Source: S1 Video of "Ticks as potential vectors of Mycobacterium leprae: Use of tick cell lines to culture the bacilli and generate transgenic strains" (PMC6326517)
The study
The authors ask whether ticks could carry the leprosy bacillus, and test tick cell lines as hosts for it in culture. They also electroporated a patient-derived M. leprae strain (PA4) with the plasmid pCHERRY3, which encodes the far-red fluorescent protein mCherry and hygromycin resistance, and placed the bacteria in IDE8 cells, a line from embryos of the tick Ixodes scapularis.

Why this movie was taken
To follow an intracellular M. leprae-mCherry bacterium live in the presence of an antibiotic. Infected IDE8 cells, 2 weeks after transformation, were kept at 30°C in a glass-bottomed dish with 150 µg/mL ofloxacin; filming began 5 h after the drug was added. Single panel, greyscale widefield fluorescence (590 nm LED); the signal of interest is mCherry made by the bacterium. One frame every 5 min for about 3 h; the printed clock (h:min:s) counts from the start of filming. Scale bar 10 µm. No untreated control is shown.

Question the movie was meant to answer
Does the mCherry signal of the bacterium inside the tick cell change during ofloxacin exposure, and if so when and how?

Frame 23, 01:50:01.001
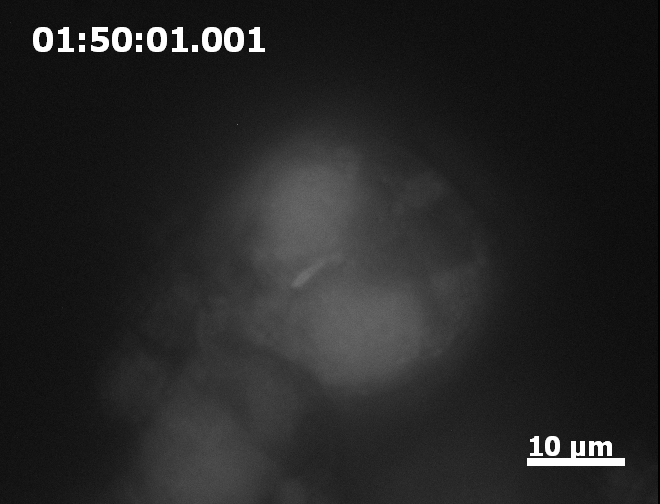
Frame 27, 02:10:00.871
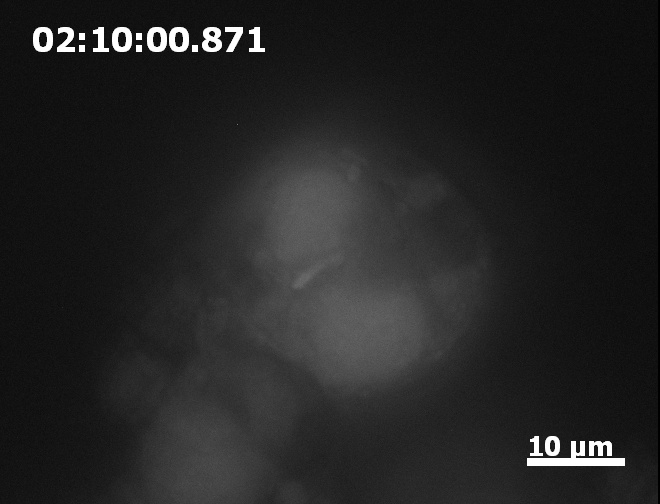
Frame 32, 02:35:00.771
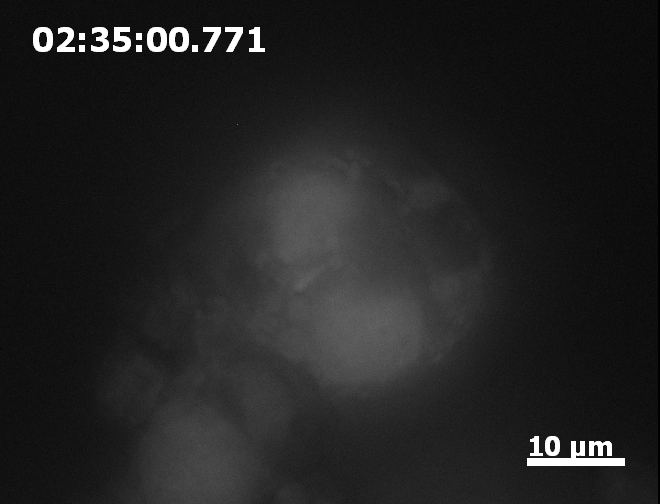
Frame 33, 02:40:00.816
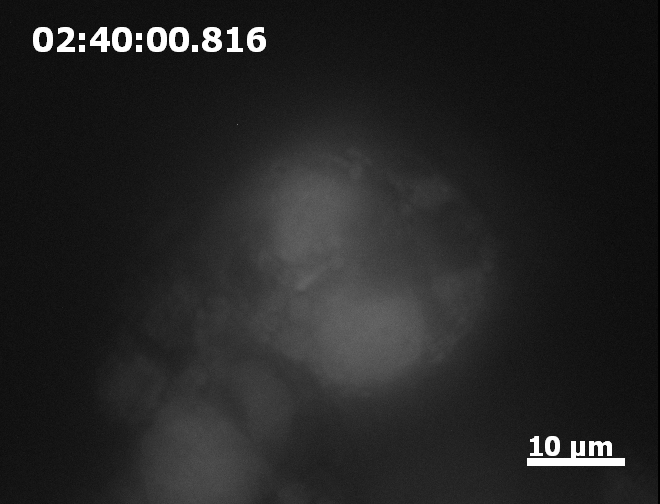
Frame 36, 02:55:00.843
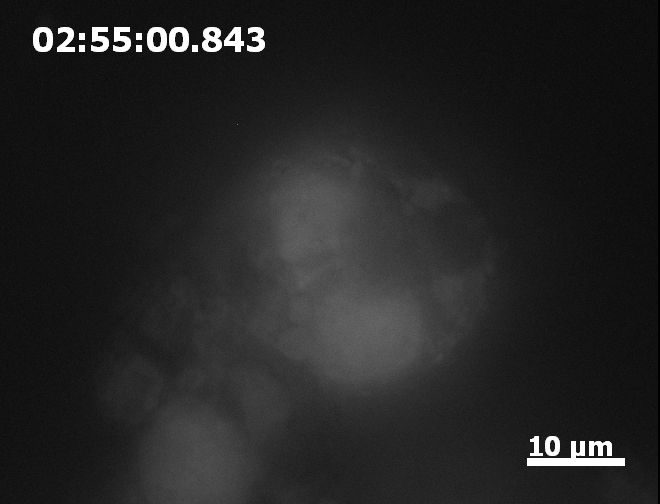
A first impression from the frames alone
The bacillus loses mCherry selectively after about two hours of steady signal, with a delayed and fairly fast onset. Seen: the rod keeps its contrast with the host until about 02:05, apart from dips shared by the whole field. It then keeps about 85% at 02:15, a little over half at 02:35 and about 30% at 02:55 (estimates from the notes). The lower body hardly changes, so the lamp is not the cause. The rod does not widen, which argues against simple defocus. Known: mCherry is generally stable, and blocking gyrase alone should not remove protein already made. Inference: a late transition such as envelope failure or activated proteolysis fits better than simple dilution or steady bleaching. About 7 h after drug addition is early for a bacterium that takes many days to double, so killing may not require active growth. With one cell and no untreated control, neither drug causation nor death is shown.

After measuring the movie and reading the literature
Leprosy bacillus fades abruptly during antibiotic exposure
In one movie of one fluorescent leprosy bacillus inside a tick cell, the glow is almost steady for two hours of filming and then falls by about two thirds in 50 minutes; the authors already report this as antibiotic killing, but the movie puts its start about an hour later than their text.

What this movie cannot show comes first. It has one bacillus in one drug-treated tick cell, with no untreated cell, no membrane dye and no z-stack. Cause, mechanism and death are therefore untested.

What is seen is clear. In 1 of 1 bacillus the signal stays within about 8% of its median from 0:05 to 2:05, then drops to 0.76 at 2:15, 0.53 at 2:35 and 0.31 at 2:55. A broken line bends at 124 min (about 119-130), with -3% per hour before and -72% after. Five different reference regions, and no reference at all, place the bend at 122-129 min. The lower host body does not dim. The dark frame 7 and the dip at frames 16-18 affect the whole field. At the end the rod is faint, but still twice the best false hit at rod-free places.

The main danger is focus. In a simple optical model about 1 um of defocus would be enough. The host rearranges late, its upper body dims by 8%, and one half of the rod fades ahead. If that upper body is the reference, the flanks of the rod brighten, as blur would predict; with two other references they do not. Against focus, the remaining outline is 8 pixels wide, compared with 9 before and about 11 predicted, and enlarged frames show it fading in place. I put focus or tilt at about 25%.

Escape of soluble mCherry after envelope failure is the simplest real loss (about 50%). Spread through the cell it would add only about 0.4 grey level, too little to see. Destruction or quenching inside the bacillus would look the same.

The source paper already describes the event: permeabilised wall and leaking mCherry, starting 6 h after ofloxacin and taking about 1 h, with a legend that names the exact moment of death. Figures 7 and 8 and Table 1 hold no ofloxacin data. Because filming began at 5 h, the onset in the movie is about 7 h, and the fade has not finished when it stops.

The nearest outside work has lysed Corynebacterium ghosts that keep their shape while losing their internal dye. Levofloxacin also breaks non-growing Pseudomonas, while moxifloxacin did not admit dye to M. tuberculosis within 3 h.

Verdict: a real observation, already in print. What remains is a measured time course from one cell, an onset that disagrees with the text, and a caution that one bacillus cannot establish killing.

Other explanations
1. Rod tilts or leaves the focal plane (about 25%, raised after the added tests). For: only about 1 um is needed in the model; nearby texture changes, upper body dims and narrows, one half of the rod leads; flanks rise if the upper body is the reference. Against: no widening at 1 of 1 rod; no flank rise with two other references; Definite Focus was used, though it holds the stage and not a moving bacillus. Model objective apertures were assumed.
2. mCherry destroyed or quenched in place (about 17%). For: no pool appears nearby. Against: no direct evidence; not separable from leak.
3. Bleaching (about 5%). Against: slope steepens roughly 24-fold at constant frame interval. Exposure was not independently recorded.
4. Lamp, scaling or saturation (under 2%). Against: same break with six normalisations; cell values stay below 120 of 255.
Cross-cutting: death from host or handling instead of drug cannot be told without an untreated cell.

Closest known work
PMC6326517 (source, opened): same event and same reading; differs in onset and gives no trace. Nearest outside: PMC5007472 (opened, passages): in Corynebacterium glutamicum, a relative of mycobacteria, antibiotic-lysed 'ghost' cells keep their shape and rapidly lose intracellular calcein, faster than bleaching. Same: shape retained, cytoplasmic signal lost. Differs: free-living, other antibiotics in the passages read, a small dye, many cells and propidium iodide. PMC10896071 (opened, passages): levofloxacin causes explosive lysis and gradual dye uptake in non-growing P. aeruginosa. PMC7089965 (opened, passages): moxifloxacin at 4x MIC for 3 h left M. tuberculosis dye uptake like medium alone. PMC8578725 (opened, passages): M. leprae in tick ISE6 cells; no mCherry or ofloxacin passage returned. Left as new: only the measured time course and its mismatch with the printed onset.

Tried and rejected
First free-length rod fit failed in frame 1 and drifted in frames 34-36; replaced by a ridge tracker. Frame 1 left out of the broken-line fit because the rod turned and shifted between frames 1 and 2. Gaussian-width fits of disc blur were unstable at large radii. The flank-level test, used at first as strong evidence against defocus, was downgraded because its sign depends on the reference region. One run stopped on a formatting error and was repeated. Searching for leaked protein across the cell was dropped: expected rise about 0.4 grey level.

